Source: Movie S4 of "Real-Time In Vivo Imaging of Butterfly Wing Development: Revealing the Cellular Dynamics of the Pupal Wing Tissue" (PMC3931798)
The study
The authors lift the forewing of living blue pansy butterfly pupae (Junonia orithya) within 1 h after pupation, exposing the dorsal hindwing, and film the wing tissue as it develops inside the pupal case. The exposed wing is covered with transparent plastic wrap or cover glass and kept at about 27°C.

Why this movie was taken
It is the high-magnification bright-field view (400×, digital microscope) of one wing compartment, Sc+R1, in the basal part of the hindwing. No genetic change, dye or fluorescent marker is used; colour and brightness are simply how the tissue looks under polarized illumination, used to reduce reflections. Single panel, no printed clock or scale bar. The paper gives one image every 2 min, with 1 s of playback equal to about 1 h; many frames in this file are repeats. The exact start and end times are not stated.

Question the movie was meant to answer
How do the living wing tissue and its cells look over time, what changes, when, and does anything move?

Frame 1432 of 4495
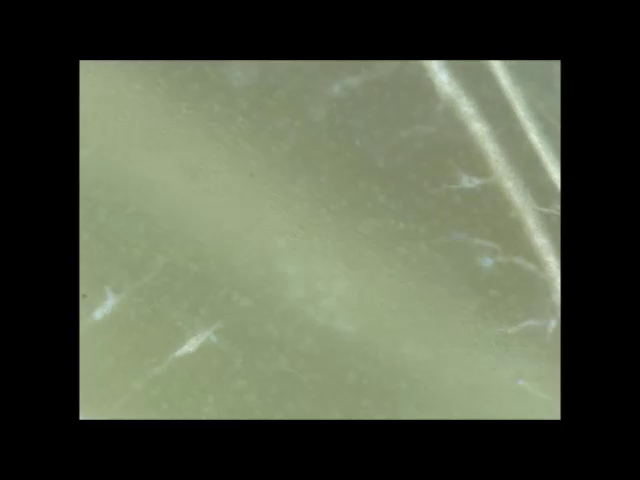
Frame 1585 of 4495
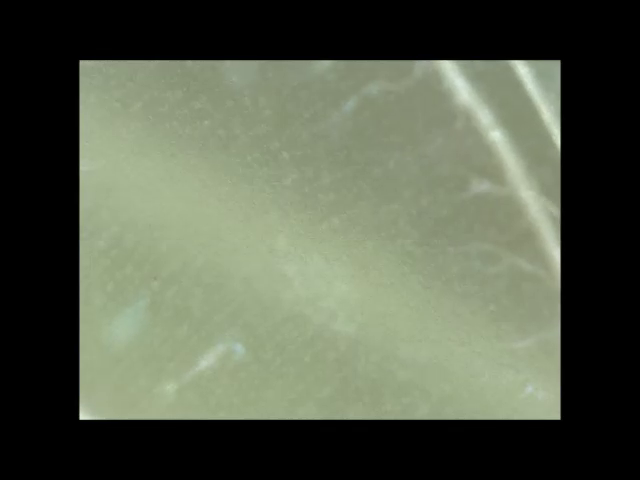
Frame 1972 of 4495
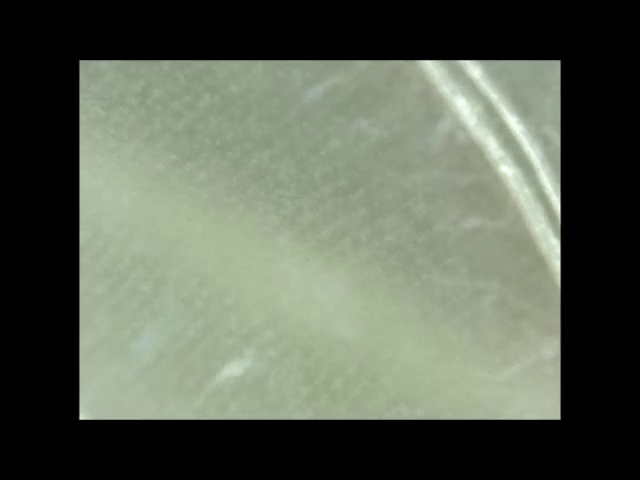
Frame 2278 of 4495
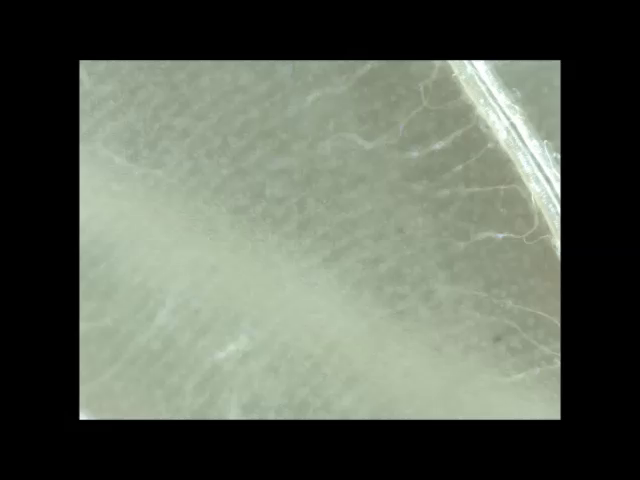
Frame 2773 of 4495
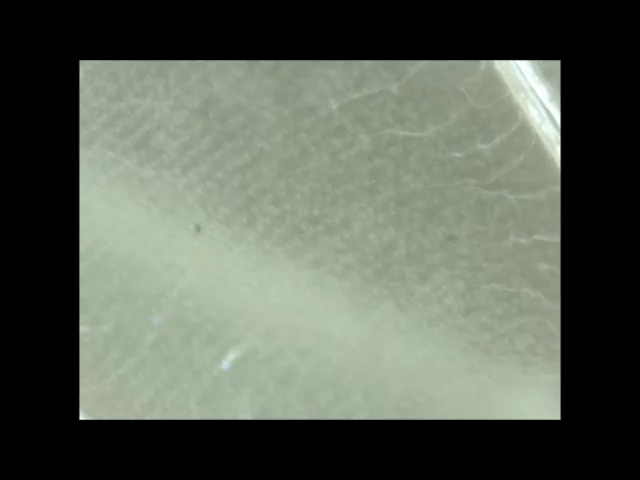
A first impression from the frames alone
The gap between the paired tracheae closes in pulse-linked steps and stays closed. Frames: the tracheae are widely separated at 1797, closer at 1925, closer again at 1972 and almost touching at 2054, and only a narrow dark line remains at 2182 and afterwards. Notes 11 and 12 place the steps at inward jerks with incomplete recoil. Earlier pulses recoiled completely, so the tissue's response appears to change from elastic to plastic. Inference: contractions may ratchet vein or lacuna narrowing. Rotation of the vein, or two tracheae at different depths sliding past one another, would look similar.

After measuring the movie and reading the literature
Paired wing air tubes meet in pulse-timed steps
In one filmed butterfly pupal wing, two parallel air tubes came together mostly in five sudden steps, one at each of the five slow wing twitches in about two hours; the tissue beside them sprang back after each twitch, but the tubes stayed closer. Whether the twitches cause this is untested.

First, what could not be tested: whether the pulses cause the movement, the true depth of the two tubes, and whether the steps recur in a second animal.

Butterfly pupal wings start with separate main air tubes (tracheae) that end up inside the adult veins. At the upper right of Movie S4 two tracheae run side by side. Fig 3a shows them as separate tubes converging beside the filmed box. Given the compartment's name, Sc+R1, they are very probably the Sc and R1 tracheae, whose later union is expected anatomy.

The observation holds in this one pair. A kymograph shows a staircase: the gap runs 63.6, 48.7, 39.8, 32.5, 23.7 and 20.1 px, then stays at 17-20 px. Pulses were detected separately from compartment texture. All 5 of 5 pulses in the window are followed by lasting narrowing, against 5 of 18 over the longer record; one earlier narrowing reversed. Intervals touching a pulse hold 38.6 of 43.5 px (permutation p = 0.001), but circular shifts rank the real timing only 3/28, 2/34, 2/34 and 2/40.

Several measurements count against tight coupling. The gap falls 4.6 px one sample before the first pulse. Reversible narrowings of 5-6 px at 1649-1713 came partly without a strong pulse. At 1897, 1945 and 1985 the captured shift is outward, with the lasting inward step on the next kept frame.

The interpretation needs narrowing. Compartment texture still recoils, so that tissue has not turned plastic. The outer trachea makes the first three steps, both the fourth, the inner the last. I read this as a loose or laterally driven trachea slipping at pulses; that is inference. Steady ridge widths, and a focus jump only after closure, argue against refocusing; tilt is not excluded.

S1, a whole-wing recording, shows the pair changing from two lines to one at about 15-16.5 h, too small to resolve steps. S2 and S3 do not show this pair.

Fig 3 puts the event at about 20.6-22.8 h with pulses about 30 min apart; the Methods clock would say 62-68 h.

The paper does not describe this, but its Fig 8b plots CuA1 vein distance staying slightly wider after pulses, a related lasting change in the opposite direction. In Zizeeria maha, moving margins push tracheae and any link to contractions is 'not understood'. What remains new is the pulse timing of the approach. Tracking the pair at 10-s intervals with depth, with pulses blocked, would decide it.

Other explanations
1. Smooth or separately timed costal inward movement (margin movement is known in Z. maha), with pulses only coinciding. For: fall before 1857, reversible narrowing at 1649-1713, S1 fusion without resolvable steps. Against: between the first four steps the plateaus change only by -3.0 to +1.3 px. Sole explanation about 17%; as the driving force that pulses release, quite likely.
2. Tilt, or sliding at different depths. For: no z-data. Against: widths steady, ridges stop at 17-18 px without crossing, S1 also ends as one line. About 12%.
3. Refocus, splice or stage shift. Against: sharpness jumps only at 2169-2177, after closure; a stage shift cannot move one trachea alone. Under 3%.
4. Tissue-wide elastic-to-plastic switch. Against: texture recoil. About 5%.
5. Undersampling: kept frames are about 5 min apart, so the order of events within a pulse is unknown. This limits mechanism.

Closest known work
Nearest opened: PMC8320941 (passages), Zizeeria maha live imaging. Same: moving margin 'pushed the existing tracheae in the margin'; pulses 1-2 per h at 19-65 h. Differs: no paired closure or steps; it says whether tracheal movement is coordinated with contractions 'is not understood'.
PMC3931798 (source, opened): pulses, and Fig 8b small lasting widening between CuA1 veins after pulses; nothing on this pair.
PMC6237780 (opened by passages): contractions and loosened tracheae in twelve species; no steps.
PMC4445562 (opened by passages): calcium waves, same species; nothing on this in the passages returned.
PMC7403717 and PMC5589913 (abstracts only): ratcheted cell pulses in Drosophila.
Established knowledge, not opened: hindwing Sc and R1 coalesce in Lepidoptera; searches did not retrieve it.
Left as new: the pair's approach in time, and its concentration at five successive pulses, in one animal.

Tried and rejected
First displacement script failed, replaced by FFT cross-correlation (21). Region R tracking was unreliable before about 1870, so region LL defines pulses; changing threshold or region keeps the same result for pulses it detects, but region C misses 1857 (40). The single-line tracker (10) picked wrong ridges after 2344; discarded. The duplicate-frame test was inconclusive, so the hold length of each image is unknown (21). Six-means fit (RSS 53 against cubic 194, quintic 159; 36) is descriptive because plateaus were chosen around the pulses. Two-Gaussian fits in S1 became degenerate once lines fused (31); no step test claimed.

